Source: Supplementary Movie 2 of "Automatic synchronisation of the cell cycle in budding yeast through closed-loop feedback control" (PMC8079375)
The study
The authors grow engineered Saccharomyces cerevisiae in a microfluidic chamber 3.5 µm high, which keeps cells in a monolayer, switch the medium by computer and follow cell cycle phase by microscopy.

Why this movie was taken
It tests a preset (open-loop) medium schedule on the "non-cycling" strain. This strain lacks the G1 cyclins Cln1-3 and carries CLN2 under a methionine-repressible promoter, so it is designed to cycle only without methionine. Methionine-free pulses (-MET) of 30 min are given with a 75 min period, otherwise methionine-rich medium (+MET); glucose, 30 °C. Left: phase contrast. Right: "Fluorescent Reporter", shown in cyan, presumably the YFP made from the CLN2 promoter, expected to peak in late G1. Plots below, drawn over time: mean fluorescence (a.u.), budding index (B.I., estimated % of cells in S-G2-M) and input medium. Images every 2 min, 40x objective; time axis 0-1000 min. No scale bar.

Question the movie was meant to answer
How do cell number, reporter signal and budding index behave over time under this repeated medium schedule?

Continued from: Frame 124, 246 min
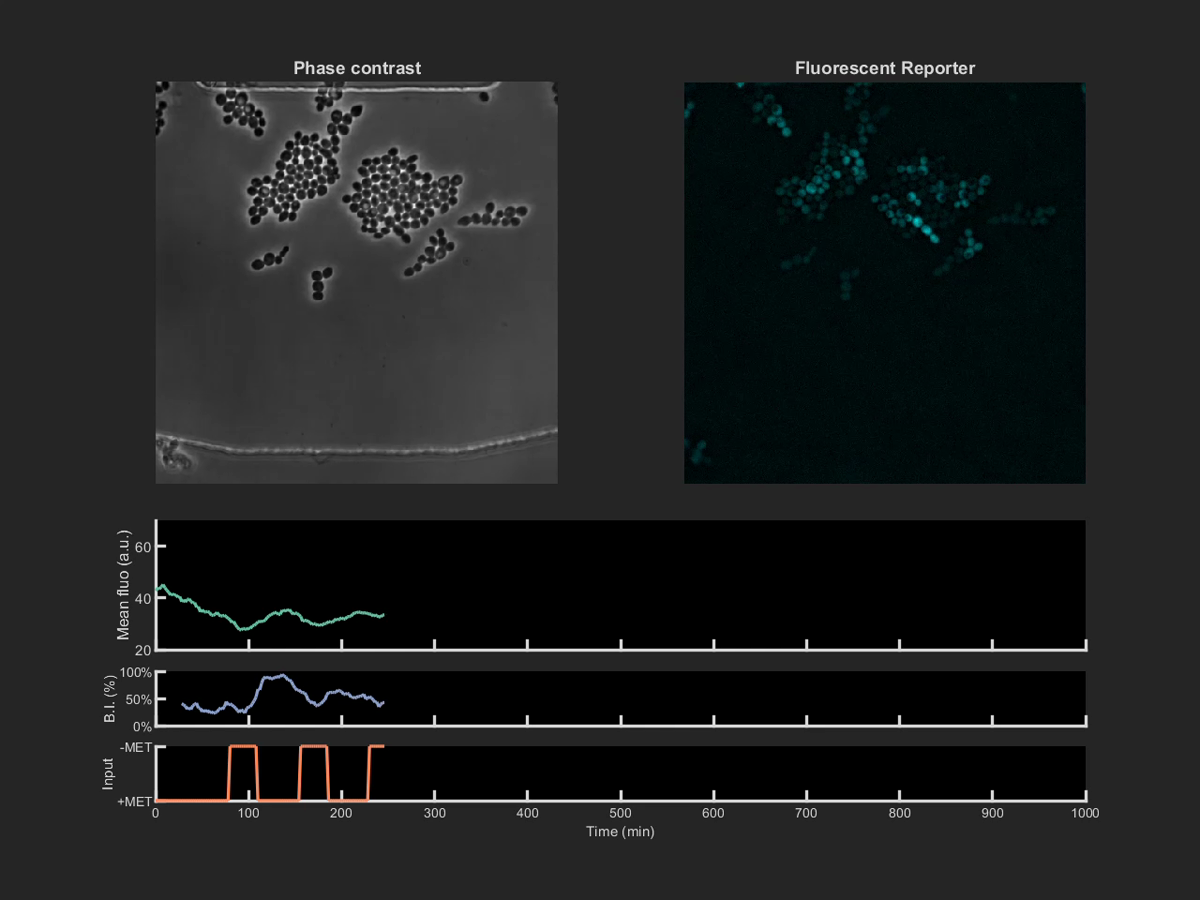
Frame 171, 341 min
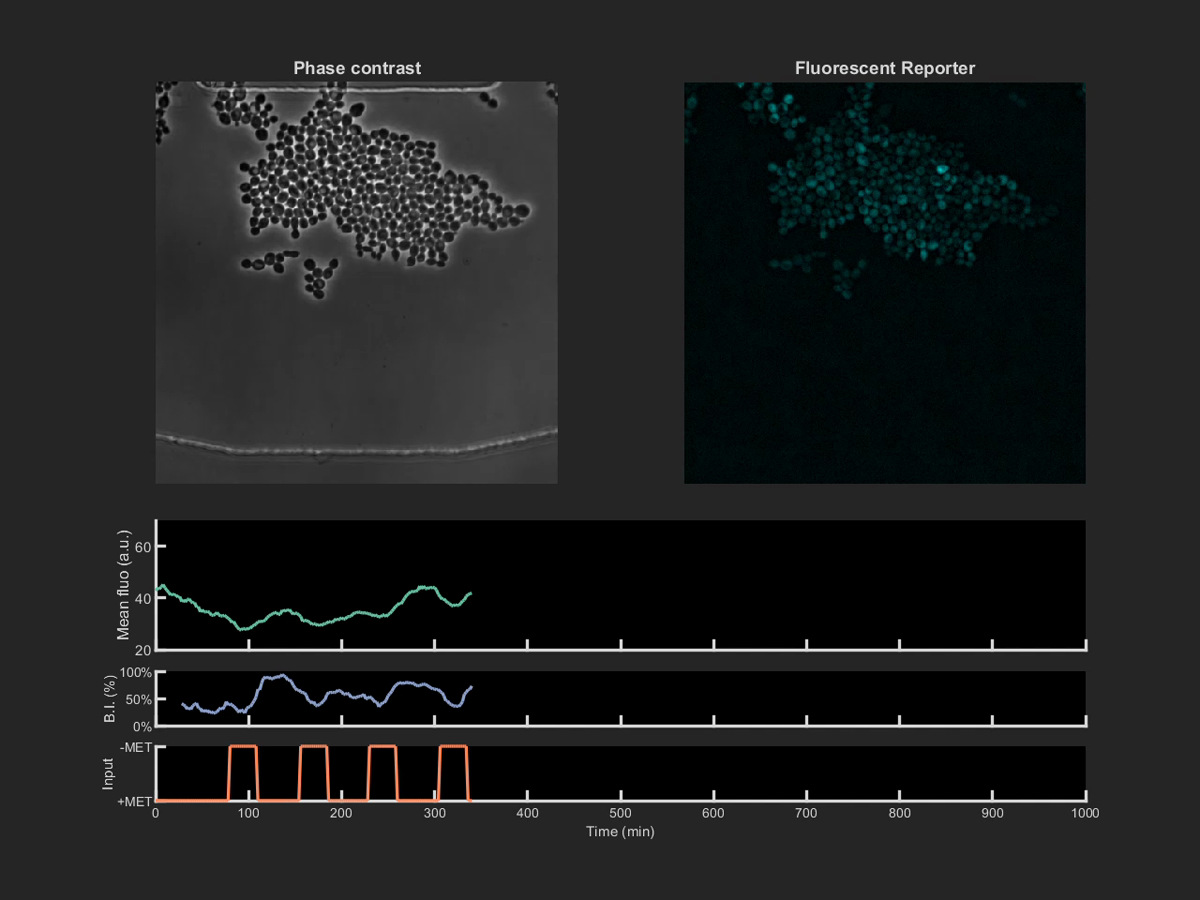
The cells that missed the second pulse rejoin the rhythm. In the isolated families that had waited, mothers and daughters put out new buds at about 258-270 min, roughly 30-40 min after the third pulse began. That pulse lifts the budding index from about 40% to 80% by 263 min, and most cells then hold there in methionine, completing S-G2-M without Cln2. Division returns many to G1, with the index at about 36% by 325 min, before the fourth pulse (about 305-335 min) drives it past 70%, still rising.

Mean reporter now follows each wave more strongly: 33 to 44, down to 37, then about 42. The fall matches growth diluting stable YFP with a roughly 90 min doubling time, so SBF probably shuts off between pulses. The rise suggests more cells fired the CLN2 promoter together. Cell number rises about 1.6-fold, and the separate colonies grow into one sheet.

The fourth pulse also began with about 65% of cells in S-G2-M, falling at much the same pace, yet recaptured more of them. Late division alone may therefore not explain the weak second response; Cln2 induction near the threshold for Start may have contributed.

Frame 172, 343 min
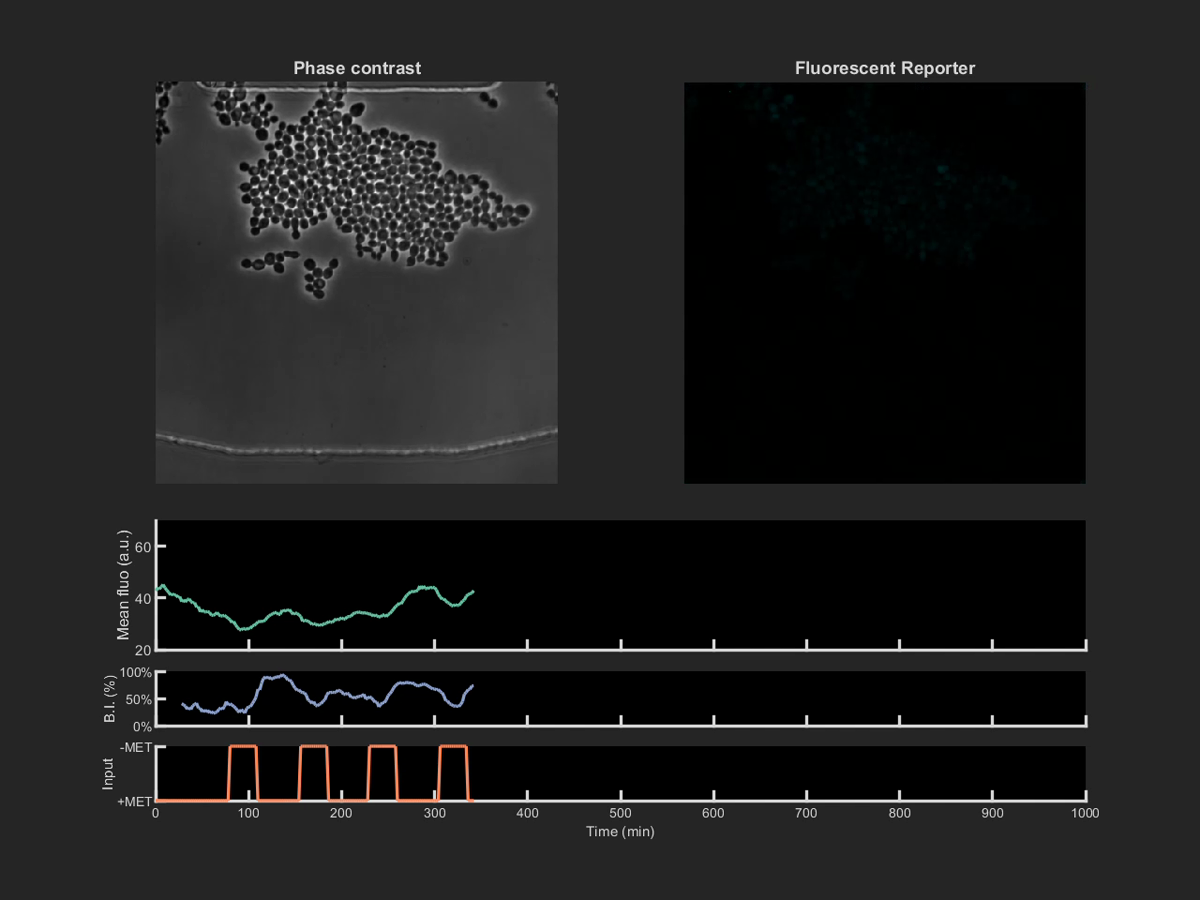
The cells keep moving into S-G2-M about 8 min after methionine returned: the budding index edges up from just over 70% to about 75%, much as it kept climbing after the first pulse. These are probably cells that passed Start late in the pulse and are only now reaching the S-G2-M call, since Cln2 should be nearly gone and Clb-Cdk1 now sustains their cycle. A rise this small could also be scoring noise, and no new buds or separations can be made out in the sheet.

The cells have not lost their YFP. The measured mean holds or rises slightly, near 42-43, while cells and background dim together and the same brightest cell still stands out. A tiny bright spot near the chamber edge, absent from the frames before and after, shows that this is display rescaling again. The measured mean cannot distinguish continued CLN2-promoter firing from maturation of YFP already made.

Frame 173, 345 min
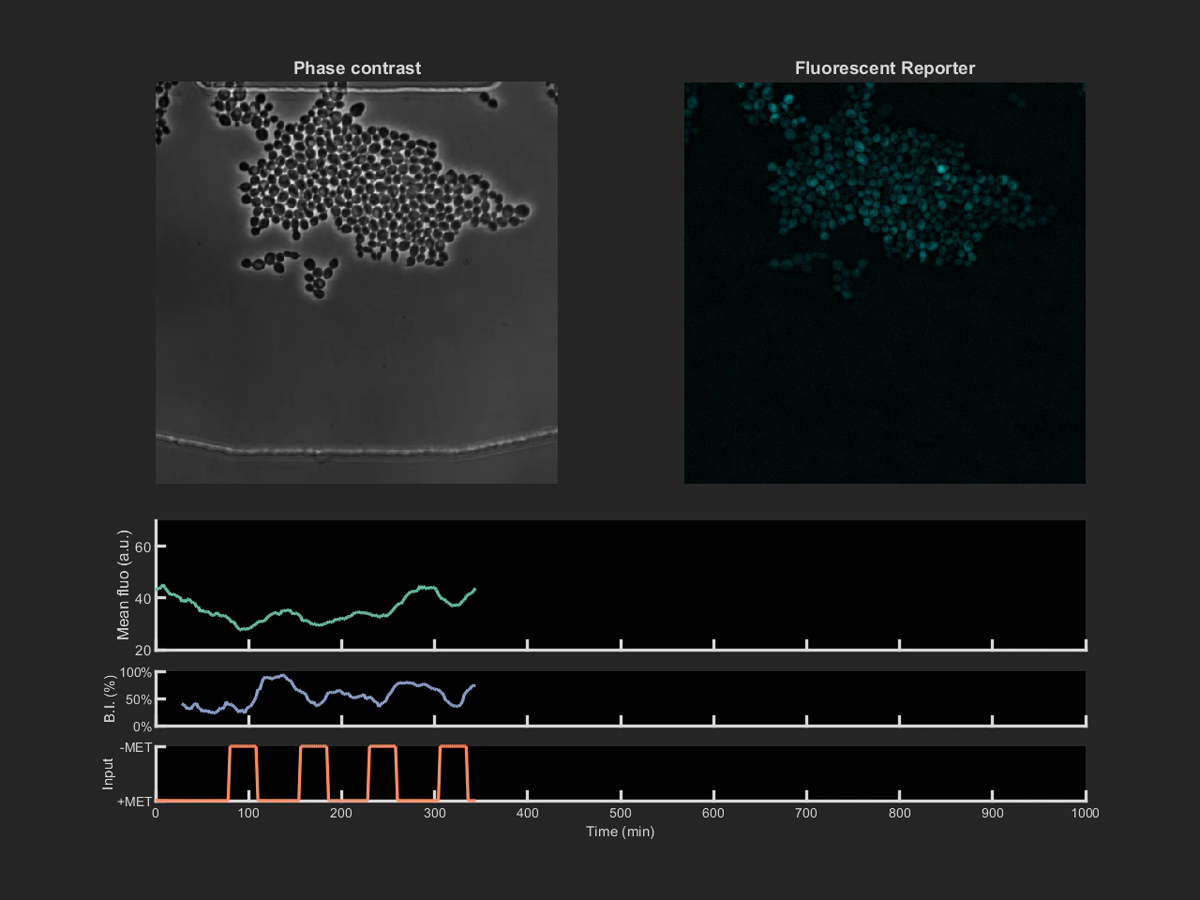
The cells remain in the S-G2-M wave launched by the fourth pulse, and none visibly buds or separates in these two minutes. The budding index holds near 75%, so late entries may be tapering off about 10 min after methionine's return, although one flat step is weak evidence. Mean reporter creeps from about 42 to 43, continuing the rise that began during the pulse. YFP maturation could explain this even if Clb-Cdk1 has already shut off SBF. The same cells are bright again while the mean barely moves, which supports display rescaling at 343 min.

Cells still carry unequal reporter: one in the sheet stands out, while the two small groups outside it are dim, apart from one slightly brighter outermost cell. These are the families that sat out the second pulse, so they have probably had one fewer round of CLN2-promoter firing and diluted their YFP for longer, although stray light from crowded neighbours may brighten the sheet. Many cells show a darker interior in the reporter, probably the vacuole, which would exclude cytosolic YFP.

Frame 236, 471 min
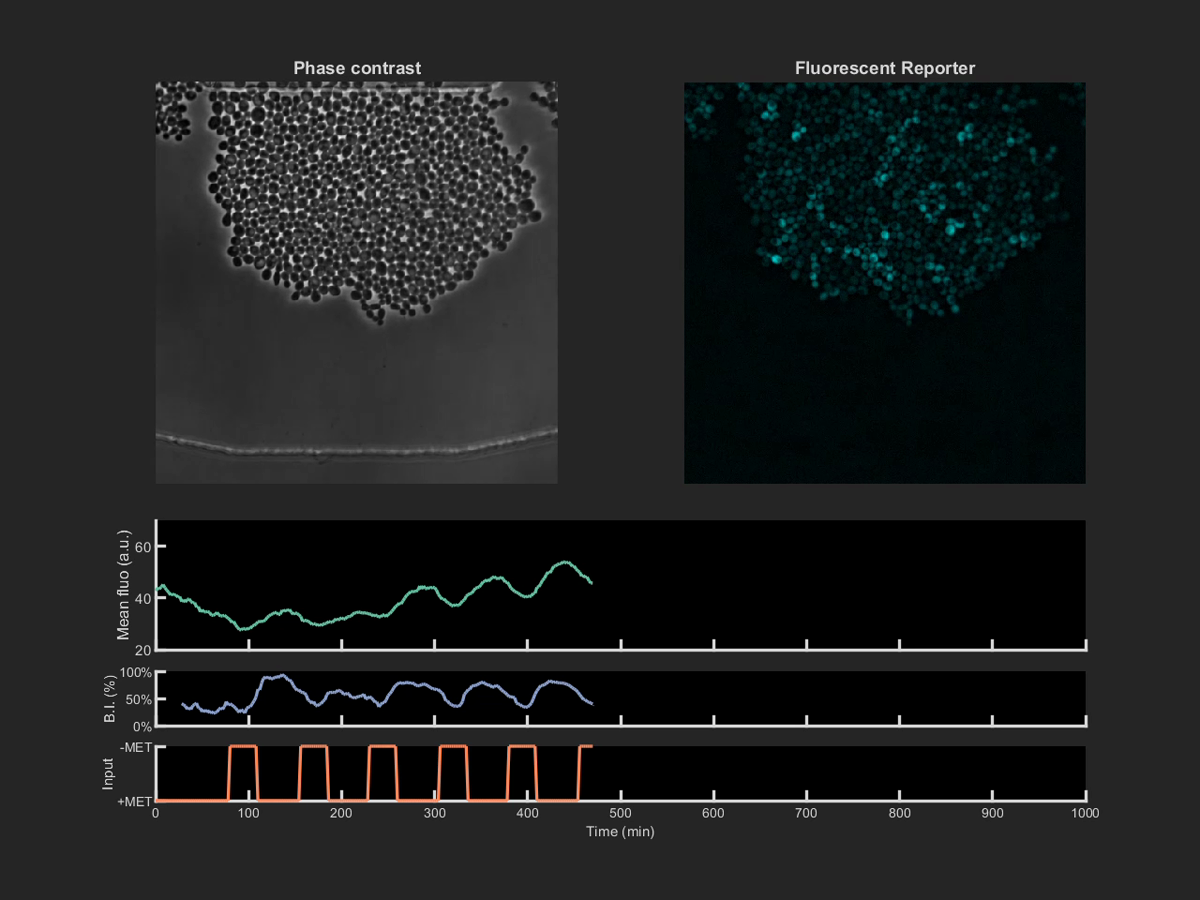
The cells are now following the medium in regular waves, with most completing about one round per 75 min period. After the fourth pulse the budding index peaks near 80%, then divisions bring it down to about 35%. The fifth pulse (about 380-410 min) returns it above 80% by about 425 min. At 471 min it is near 41%, as more cells divide 16 min into the sixth pulse. Each trough falls inside a pulse, so newborn G1 cells probably emerge just as Cln2 is returning. The floor never reaches zero, so synchrony is partial.

Reporter peaks climb from about 48 to 54, and the trough between them is near 41. Stable YFP probably outlasts one period and accumulates, though stray light from crowding could contribute. Visible cells roughly double in number while the sheet's area grows about 1.6-fold, absorbing the small outlying groups; cells crowding out of view may hide further growth. In one formerly dim group, two cells brighten strongly by about 378 min, before it merges, as expected of a family that has rejoined the waves and fires the CLN2 promoter again.

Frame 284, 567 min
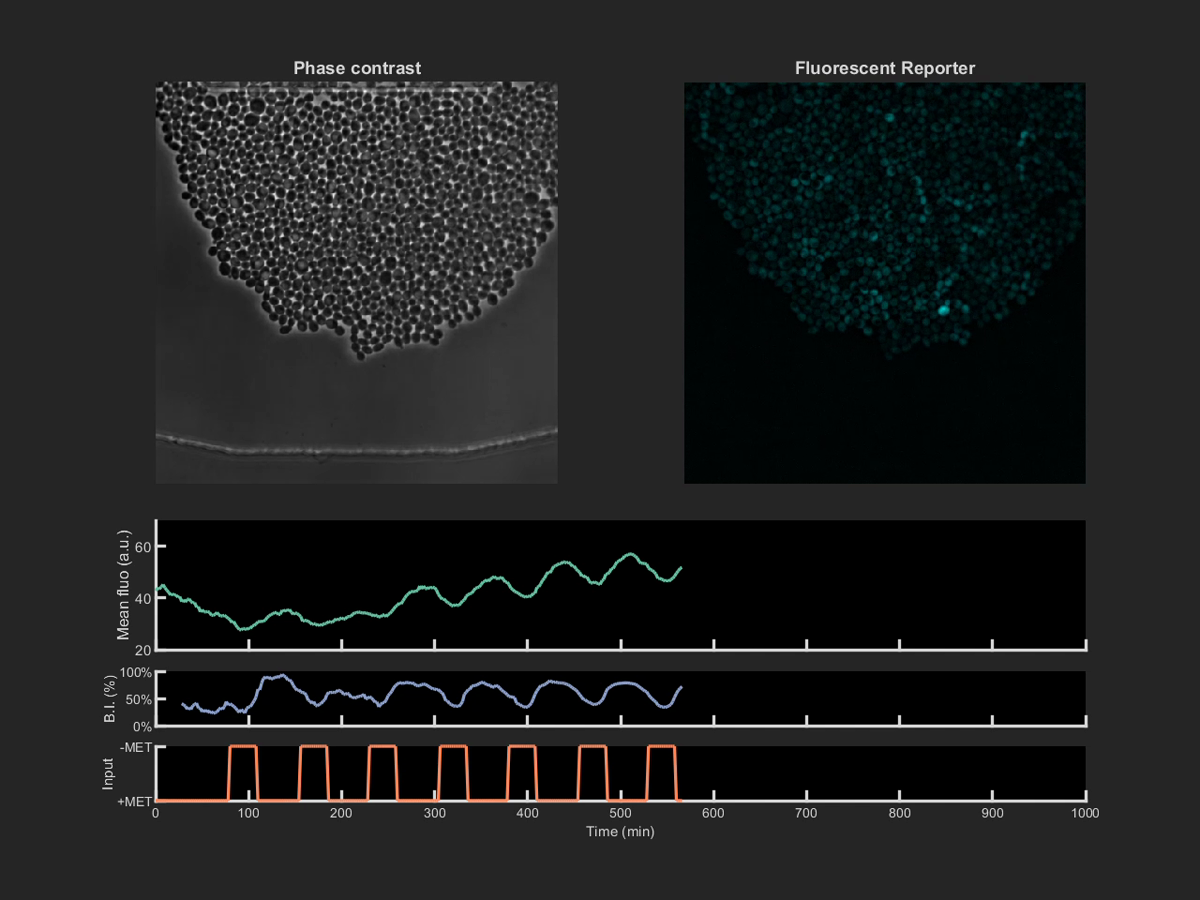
The population is now locked to the medium, with budding index troughs about 75 min apart, matching the pulse period. The sixth pulse lifts the index from about 40% to 80% by 500 min, and divisions bring it down to about 35% near 547 min. The seventh pulse (about 530-560 min) then takes it past 70%. Each rise starts 15-20 min into a pulse, the probable time for Cln2 to accumulate and carry G1 cells through Start. Synchrony is holding rather than improving, since about a third of cells remain out of phase at each trough.

Mean reporter peaks near 57, only slightly above the previous 54, and its trough rises only from about 45 to 46. YFP made per wave is probably coming into balance with dilution by growth. The sheet looks dimmer although its mean is climbing to about 52, probably because display scaling follows one persistently bright cell near the front. That cell may have kept firing the promoter without dividing. The sheet advances and merges with neighbouring colonies, now nearly filling the upper view, so cells pushed in and out make proliferation hard to gauge.

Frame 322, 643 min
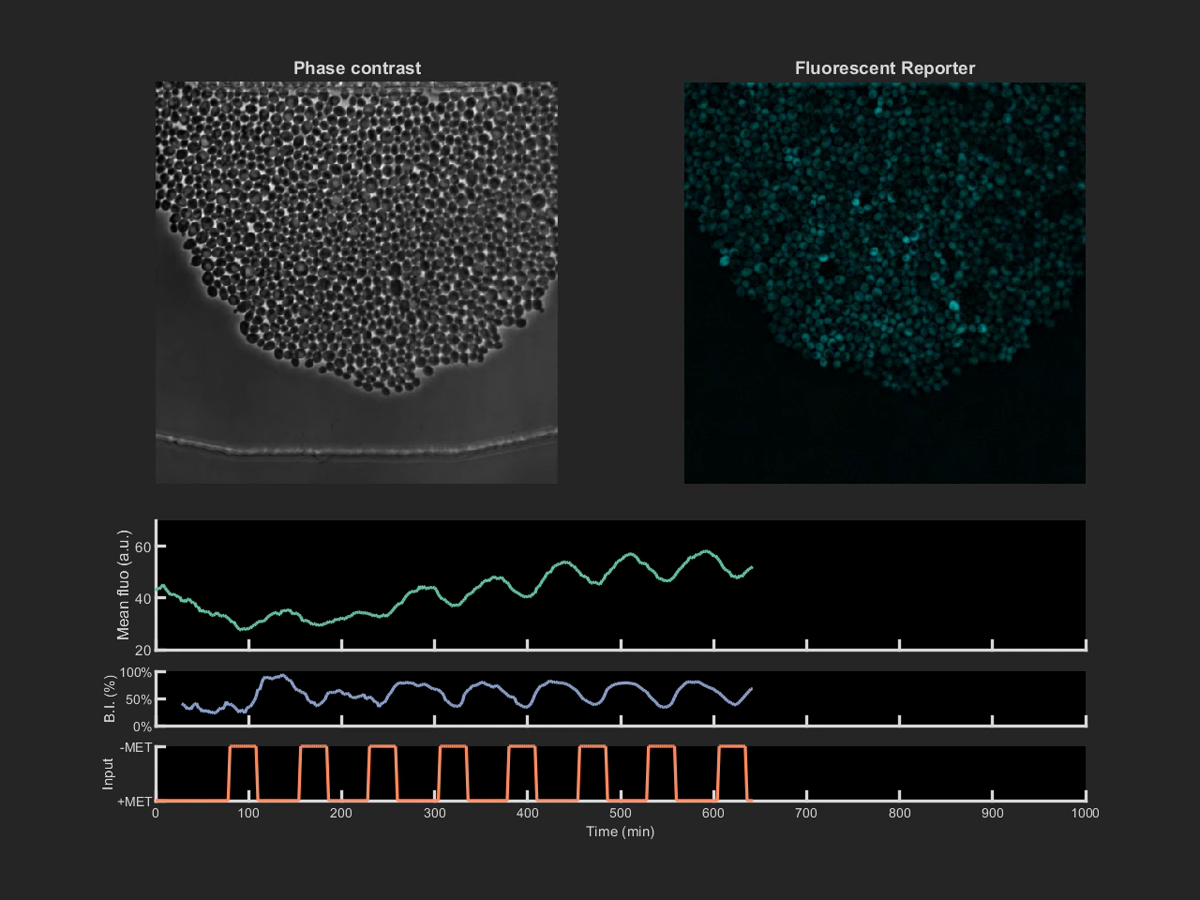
The population goes through another full round at the medium's pace. After the seventh pulse the budding index peaks just above 80% near 585 min. Divisions then bring it down to about 40% near 625 min, before cells entering the cycle in the eighth pulse (about 605-635 min) raise it to nearly 70%. The rise again starts about 20 min into the pulse, which fits time for Cln2 to build up. This trough is slightly shallower than the last, so synchrony is still not tightening.

Mean reporter peaks near 58, falls to 48 and is back at about 52, only slightly above the previous round, which supports production nearing balance with dilution. At its peak, many cells behind the front brighten together, and the cell that dominated at 567 min no longer stands out. This weakens my suggestion that it kept firing without dividing. Growth pushes the sheet's front outward, though dividing cells are increasingly hard to count as they crowd past the edge of view.

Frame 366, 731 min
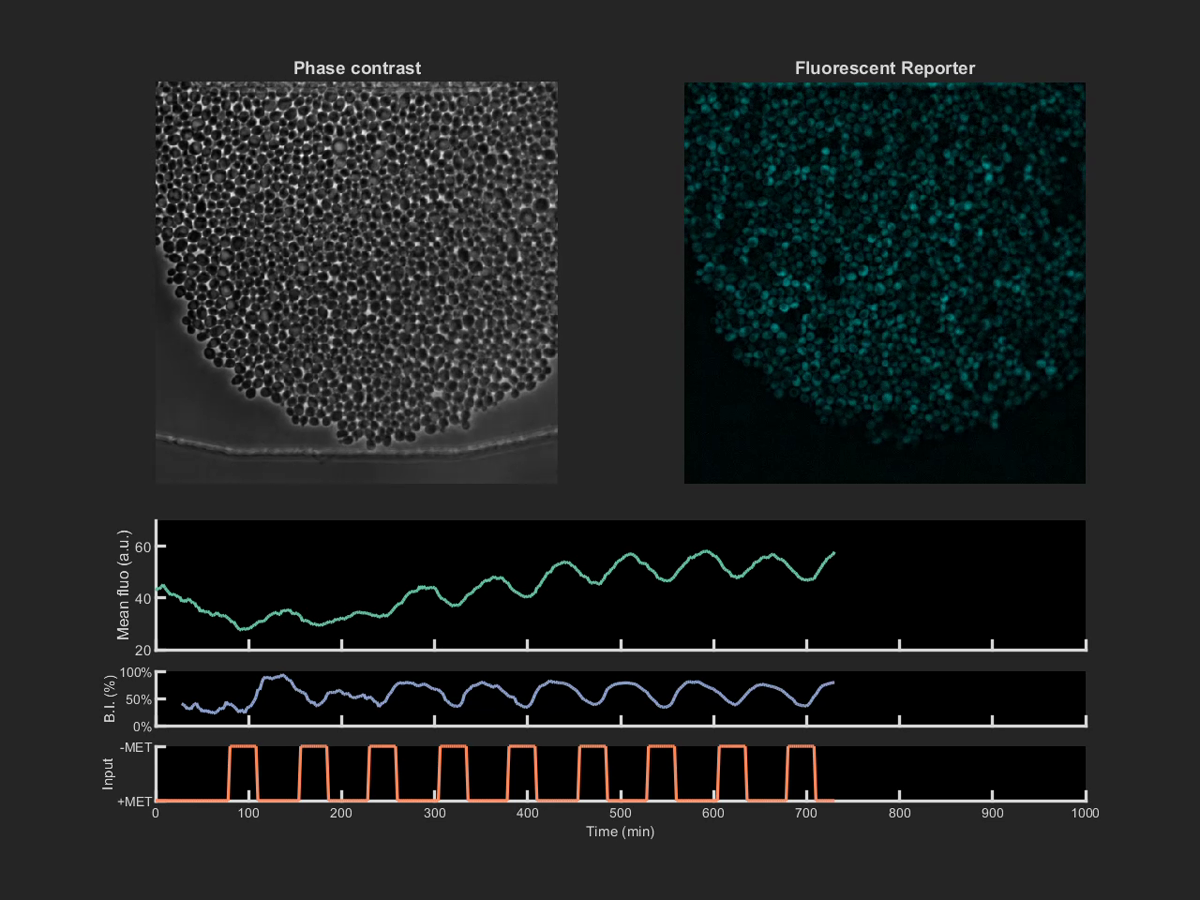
The cells complete the eighth wave less fully than the last, then respond strongly to the ninth pulse. The budding index peaks near 76% around 655 min, against just above 80% before, so somewhat fewer cells probably caught the Cln2 window. Divisions lower it to about 37% near 700 min, and the ninth pulse (about 680-710 min) lifts it to 80% by 731, again with a roughly 20 min lag. The weak wave was therefore not the start of lost entrainment.

Mean reporter peaks near 57, falls to 47 and returns to about 57. Peaks have stopped climbing, strengthening the case that YFP production balances dilution. As it falls, the sheet breaks into bright clusters and dim patches, which even out as the next wave brightens many cells. Adjacent cells are probably relatives sharing reporter history or cycle phase. Proliferation has pushed the sheet almost to what is probably the chamber wall, so crowding there may soon affect growth.

